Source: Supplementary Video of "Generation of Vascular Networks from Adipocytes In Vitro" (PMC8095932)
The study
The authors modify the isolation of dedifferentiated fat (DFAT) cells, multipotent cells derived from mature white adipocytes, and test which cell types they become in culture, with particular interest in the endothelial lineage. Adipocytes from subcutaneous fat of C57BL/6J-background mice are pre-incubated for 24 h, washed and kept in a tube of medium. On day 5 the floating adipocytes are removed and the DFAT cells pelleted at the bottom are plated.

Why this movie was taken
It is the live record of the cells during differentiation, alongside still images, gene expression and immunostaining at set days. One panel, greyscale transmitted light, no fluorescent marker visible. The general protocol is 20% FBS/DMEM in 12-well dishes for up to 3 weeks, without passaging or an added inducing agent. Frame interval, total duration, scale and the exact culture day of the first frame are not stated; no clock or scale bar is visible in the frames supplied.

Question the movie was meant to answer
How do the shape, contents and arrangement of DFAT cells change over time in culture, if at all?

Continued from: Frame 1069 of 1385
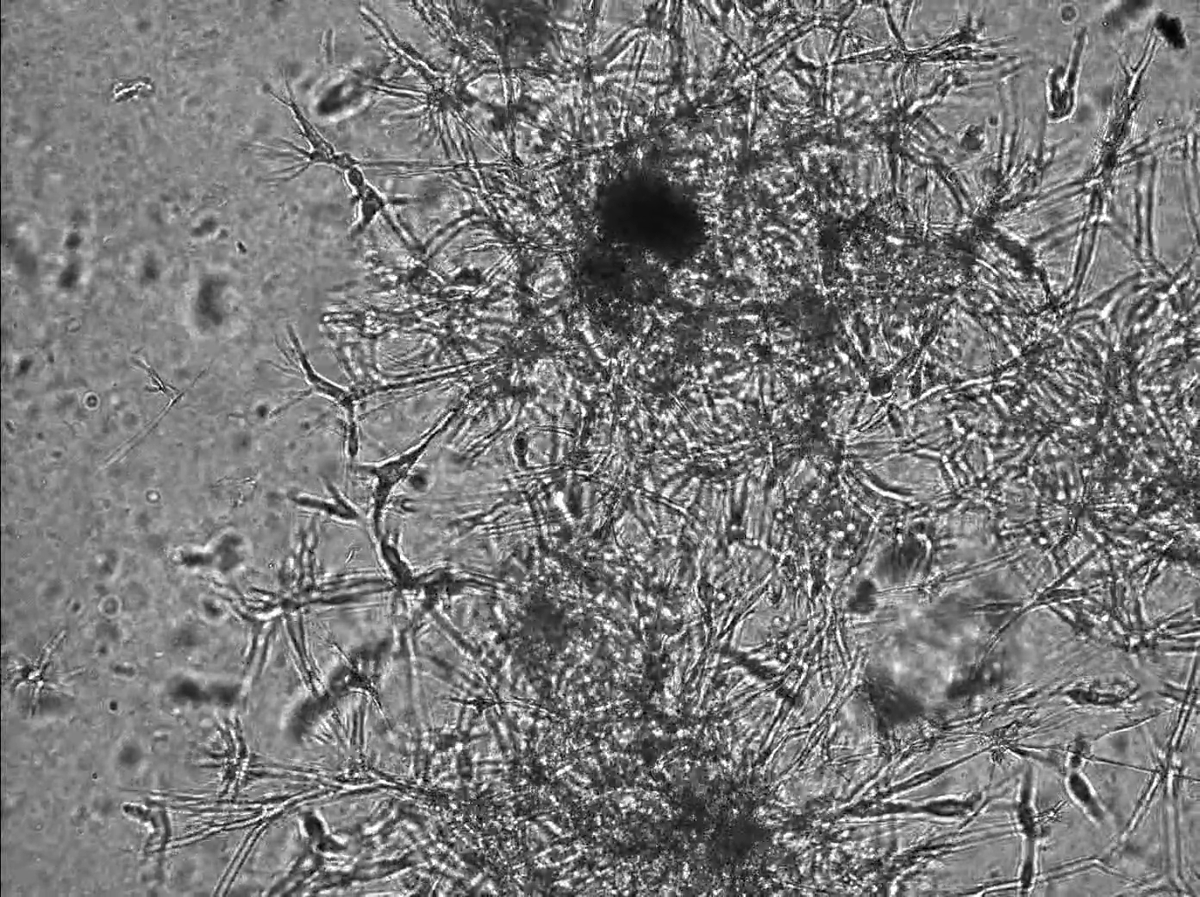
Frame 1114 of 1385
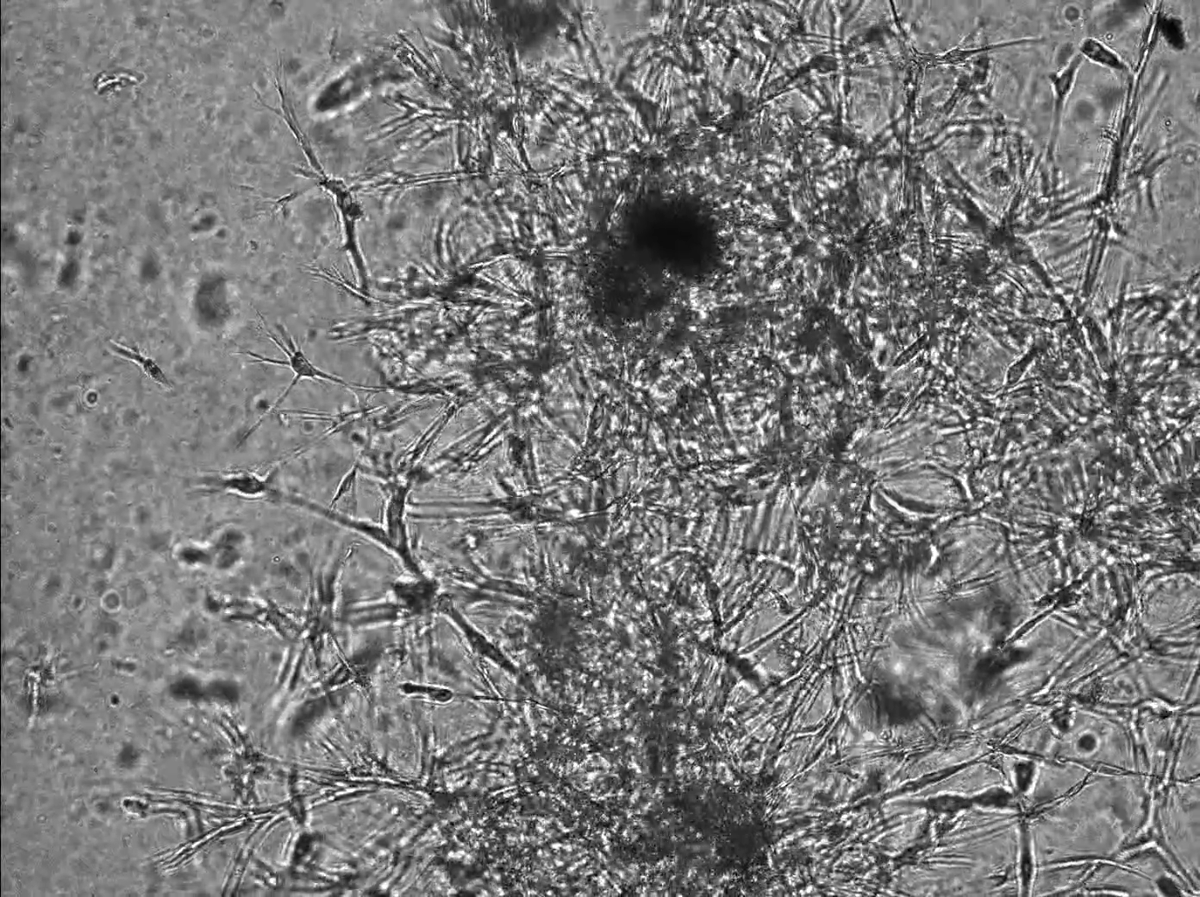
The left peripheral loop has come apart, and its cells are redeployed individually. The upper strand parts from the zigzag chain around mid-interval, and its branched cell becomes a compact star that moves slightly outward while a thin strand still ties it to the upper mass. The loop I described as closing was therefore a transient contact, probably too weakly adherent to bear tension.

Below the break, a side-branch cell shortens early into a compact body, then moves outward. By the end a long process ties it to the chain, which suggests a leader cell trailing a tether. The isolated three-pronged cell withdraws its long process and becomes a spindle, as expected when one protrusion axis wins.

At lower right, a bipolar cell advances steadily outward, while an arm of the lower star thickens and reaches a vertical cell. The upper core keeps creeping toward the join. Near the top-right strand, a bent body resolves into two touching bodies that then draw apart, with no cell arriving. Two cells lying side by side, or a division, could produce this; no clear rounding precedes it, so separation of two cells is more likely.

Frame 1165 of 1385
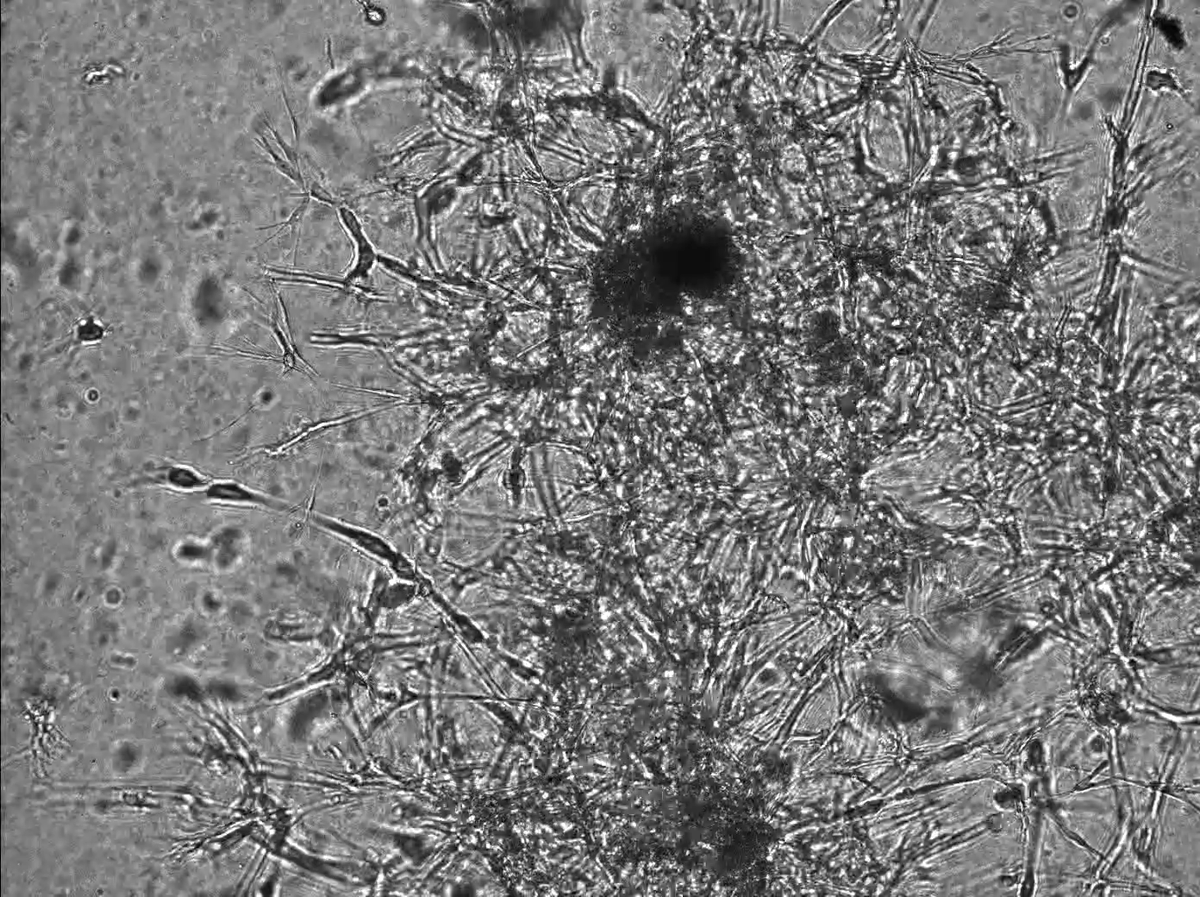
The left chain is sending a second cell out along the leader's tether, while the upper mass keeps hauling its core toward the join. A dark body leaves the chain's branch point early, slides along the tether and reaches the leader by about mid-interval, so the tether serves as a migration track. Its rear then lets go of the chain, the pair stays linked by at most a very fine thread, and the line thickens again by the end with two dark bodies in tandem. The second body is thus a follower that caught up; division is not needed to explain it. The chain's upright arm thins by mid-interval and is lost late, and the kink at the branch point straightens, as expected when tension realigns cells along one load path.

The isolated spindle shortens and ends as a compact dark body with fine hairs, which could mean retraction, preparation for mitosis or injury. The star cell slims down, so its compact form was transient.

The upper core creeps on steadily, and its neighbouring dense region becomes more compact. Above it, rounded gaps framed by thicker strands appear, probably as contraction bundles cells; these are openings in the mesh and not demonstrated lumens. Lineage stays open.

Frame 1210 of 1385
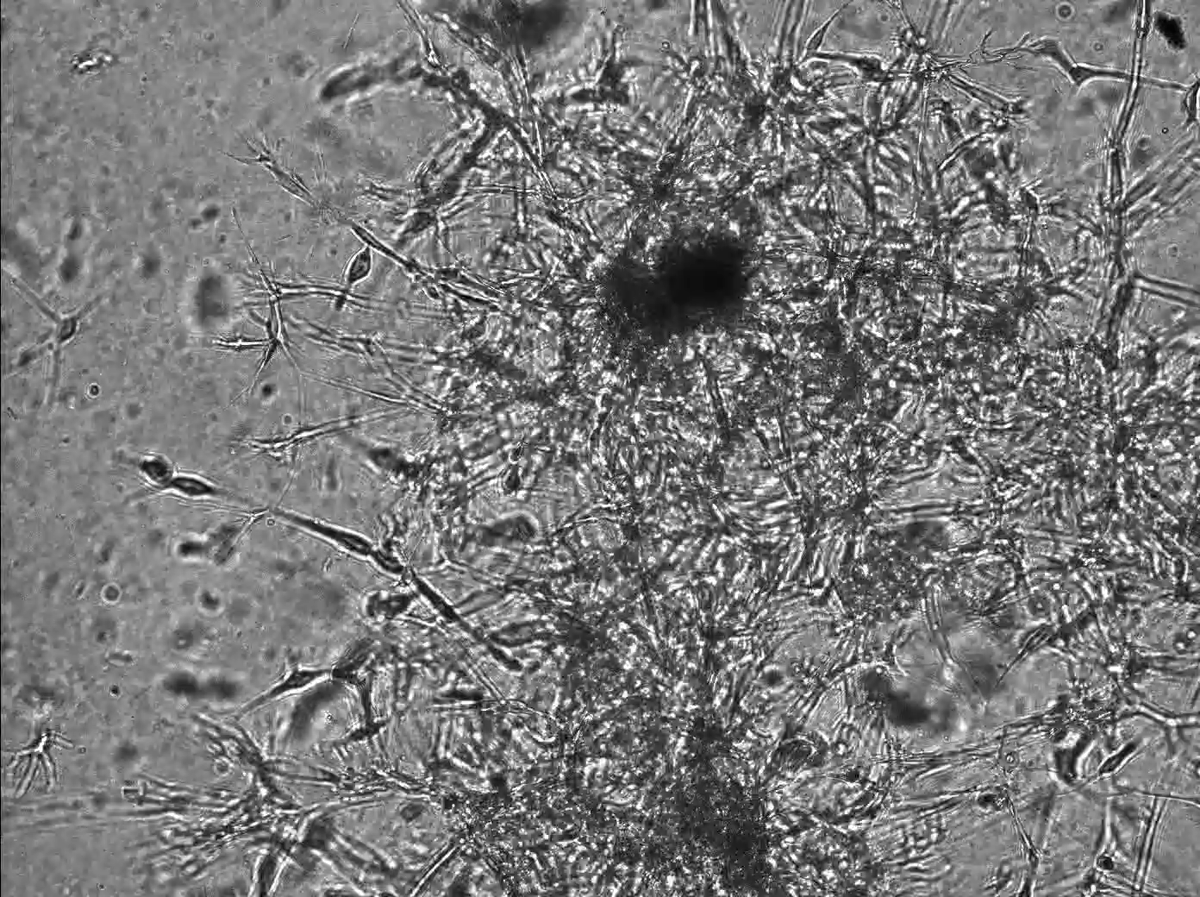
Tension keeps compacting the aggregate while cells at its rim change shape and partners. The upper core creeps toward the join at an unchanged pace, and the dense tissue beside it darkens and tightens, probably as actomyosin contraction packs cells together. The rounded openings above it hold at first, then are crossed or reshaped by strands, which supports mesh gaps rather than stable lumens.

At the left, the leader first pulls ahead of its follower, then stalls and rounds while the follower closes up behind it, so the pair migrates by alternate advances. The isolated compact cell extends long processes again, so its rounding was reversible and injury is less likely; no division is resolved.

At top right, a branched cell elongates and links the mesh to a second cell near the field edge, its long process crossing the upright strand on the way. At lower right, an upright cell loses its long shape, shifts sideways and ends as a thick curved body, consistent with detachment and repolarisation. Elongation and bridging still do not reveal lineage.

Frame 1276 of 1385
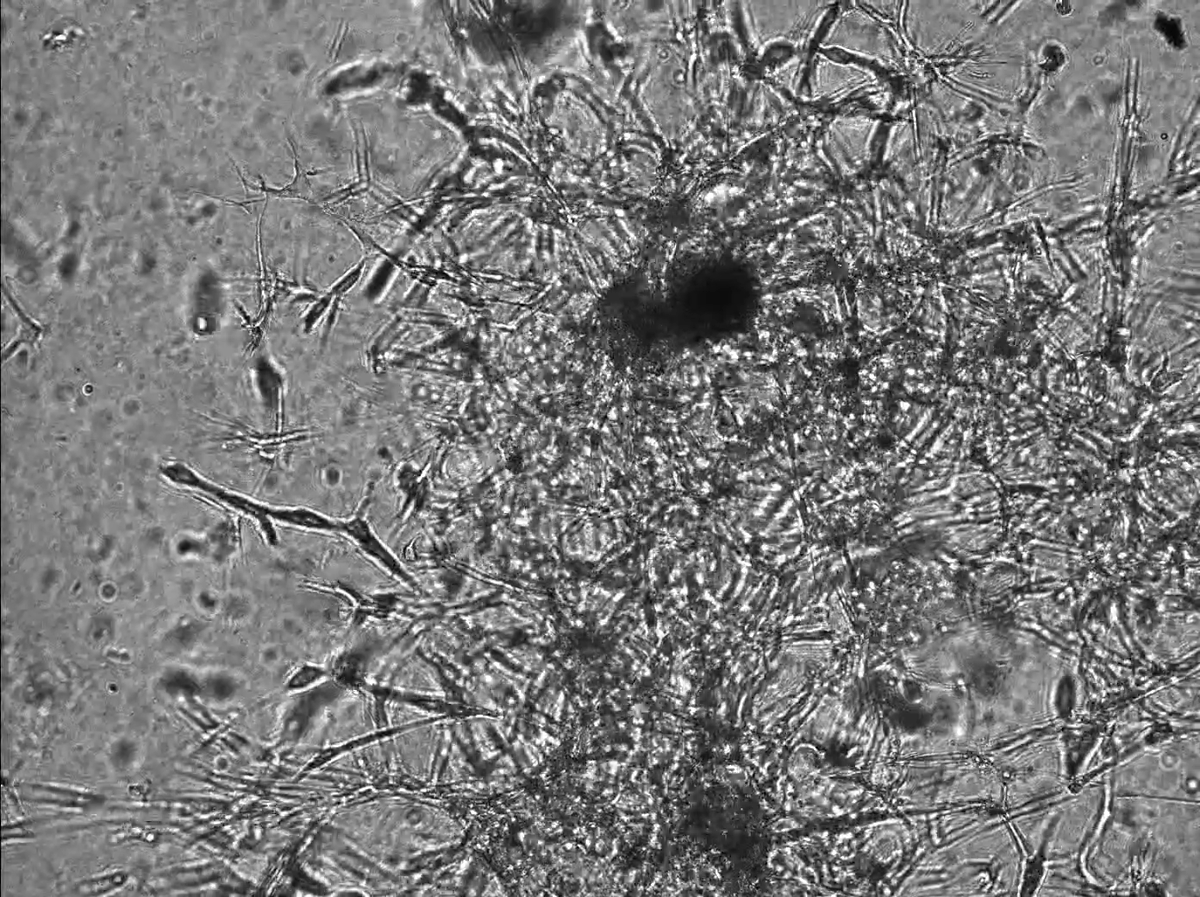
The network is replacing its rim connections again, while its interior stays packed and barely moves. The upper core creeps only slightly toward the join, more slowly than before, so compaction has probably slowed as crowded tissue resists further pull.

At top right, the cell that bridged the mesh to a cell beyond the upright strand was only a temporary link: it lets go on both sides around mid-interval, shortens and ends round on a thin tail. Recoil after lost adhesion fits best, but preparation for mitosis remains possible.

At the left, the leader and follower rejoin the cells of the chain behind them, and together they become one thick strand with side branches. The gap closes as the chain's bodies move outward and the leader's front process draws back a little, suggesting that the strand shortens from both ends; the cells could overlap closely without fusing. A compact dark body appears below the neighbouring star by mid-interval, then becomes teardrop-shaped, probably a cell leaving the rim. The isolated cell slips toward the field edge.

Meanwhile the lower star sends a straight strand rightward, and its leftward arms become more parallel, consistent with tension aligning cells. No division, lumen or lineage is resolved.

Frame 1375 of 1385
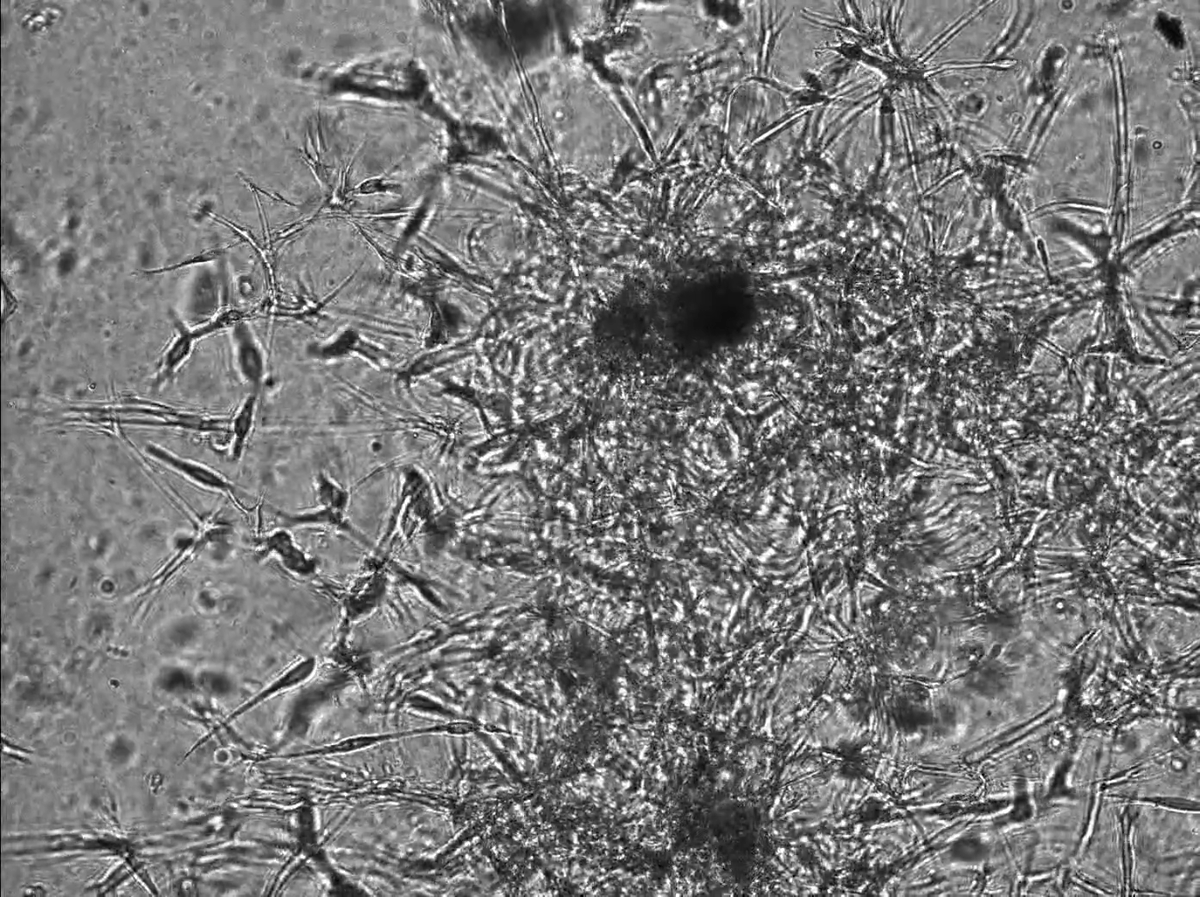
Cells at the left rim are loosening from one another and exploring individually, while the packed interior holds. The thick strand first lets go at its base, which contracts into a compact body. By mid-interval the strand has resolved into a slim spindle and at least two compact bodies linked by thin processes. That supports close overlap rather than fusion; since several bodies had joined to make the strand, no newcomer or division is needed to account for them. Just above, a spiky tuft steadily lengthens into a bundle of straight processes pointing away from the mass, tied to an elongating cell, so protrusion here is directional, perhaps toward free space.

At top right, the cell that had rounded up on its tail stretches out again, which favours reversible recoil over mitosis. The neighbouring upright strand gains side arms and becomes a star-shaped hub, so the mesh keeps forming junctions. The dark core barely moves, fitting the slowed compaction noted before. Shape still gives no lineage.

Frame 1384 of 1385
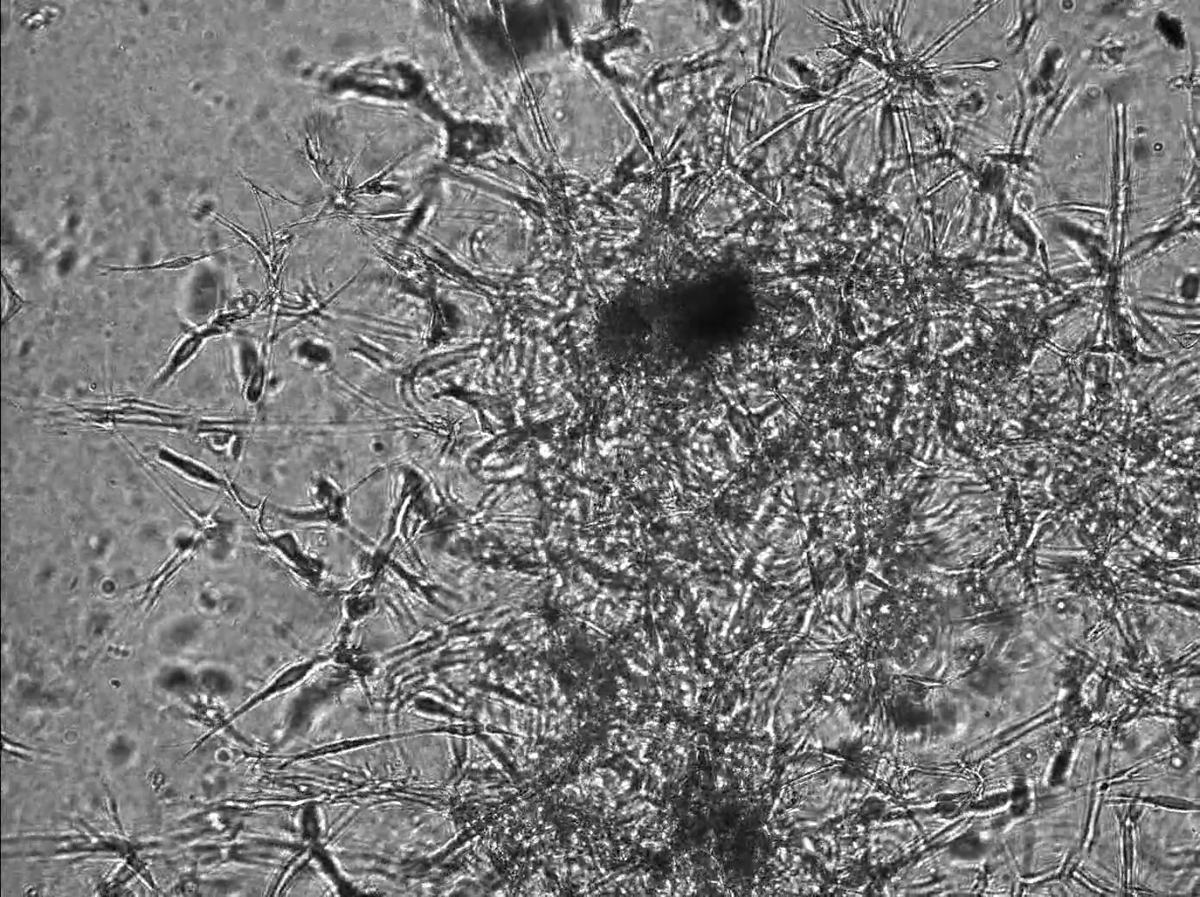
Cells at the left rim continue to change partners while the interior and its dark core hold almost still. A curved cell breaks from its strand early and ends as a compact oval body, probably recoiling after losing adhesion, although preparation for mitosis cannot be excluded. Above it, a slim spindle cell pushes outward, and a compact body nearby elongates along its processes. A longer cell below keeps its tail until late, then shortens quickly, which suggests rear detachment. At top right, the star-shaped hub's upright arm progressively draws back while its side arms persist, so even a junction's supports are temporary.

Over the whole movie, small round cells became a contractile, constantly remodelled network of elongated cells around dense aggregates. This shows adhesion, motility and collective tension; any added proliferation remains unproven. The vessel-like layout alone cannot identify endothelial cells: that needs the markers measured separately, since no lumen is resolved here.

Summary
DFAT-enriched cells settle loosely, then adhesion, protrusion and collective tension, probably actomyosin-driven, rebuild them into a network. Times are frame numbers, as no interval is given. At frame 1 nearly all cells are round. By frames 10–28 a few grainy cells attach and contract the layer into clumps; by 202 these round up and fuse into compact aggregates. From about 376 the aggregates send out branching strands of elongated cells, and by 550–724 strands that meet draw neighbouring clusters together. Links span the central gap by 856–925. At 928 the masses are abruptly joined across a broad front, probably after a break in recording worth roughly 60 frames of earlier core movement, so the order and speed of that step are unknown. Up to 1384 the packed interior slows while rim cells keep linking, letting go, recoiling and extending again. Cell-covered area falls by roughly half as the layer gathers (10–202), then about doubles by 1384, through spreading, arrivals and perhaps proliferation, but no division is resolved.

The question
The movie answers it partly. Shape changes clearly: round cells (frame 1) give way to elongated, branched and spindle-shaped ones (550, 925, 1384), although round forms recur reversibly. Arrangement also changes clearly: scattered cells become clumps (28), fused aggregates (202), sprouting stars (376–550) and a joined network (856–1384). Contents are barely answered: some early large cells look grainy, but lipid, vacuoles and debris cannot be told apart, and the later dark cores probably reflect thickness. The layout resembles endothelial cords, yet stromal cells can make similar ones, no lumen is resolved, and starting purity is unknown. Lineage therefore needs the study's expression and immunostaining data.

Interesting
1. Aggregation precedes most spreading (frames 10–202). A minority of adherent cells may gather passive neighbours; gathering is clear, but the division of labour is moderately likely. Sparse labelling with tracking and a viability dye, with and without blebbistatin, would test it and show whether the cargo is alive.

2. The upper dark core travels toward the join at a fairly steady pace (about 800–1210), then slows and almost stops (1210–1384). The mass may be hauled by network tension until crowding resists. Movement is certain; the cause is moderately supported. Laser-cutting strands should cause recoil and alter drift, while confocal stacks would show whether the core is thick, dying or lipid-rich.

3. Rim cells swap partners, round up and re-extend (1069–1384), and one slides along another's tether to catch up with it (1123–1141), so the network may persist through turnover of its links. Turnover is clear; some rounding, or the separation of two touching bodies (about 1081), could still be mitosis. Membrane and nuclear reporters, with EdU, would separate recoil, division and arrival; cadherin or integrin blockade would test which adhesion sets link lifetime.

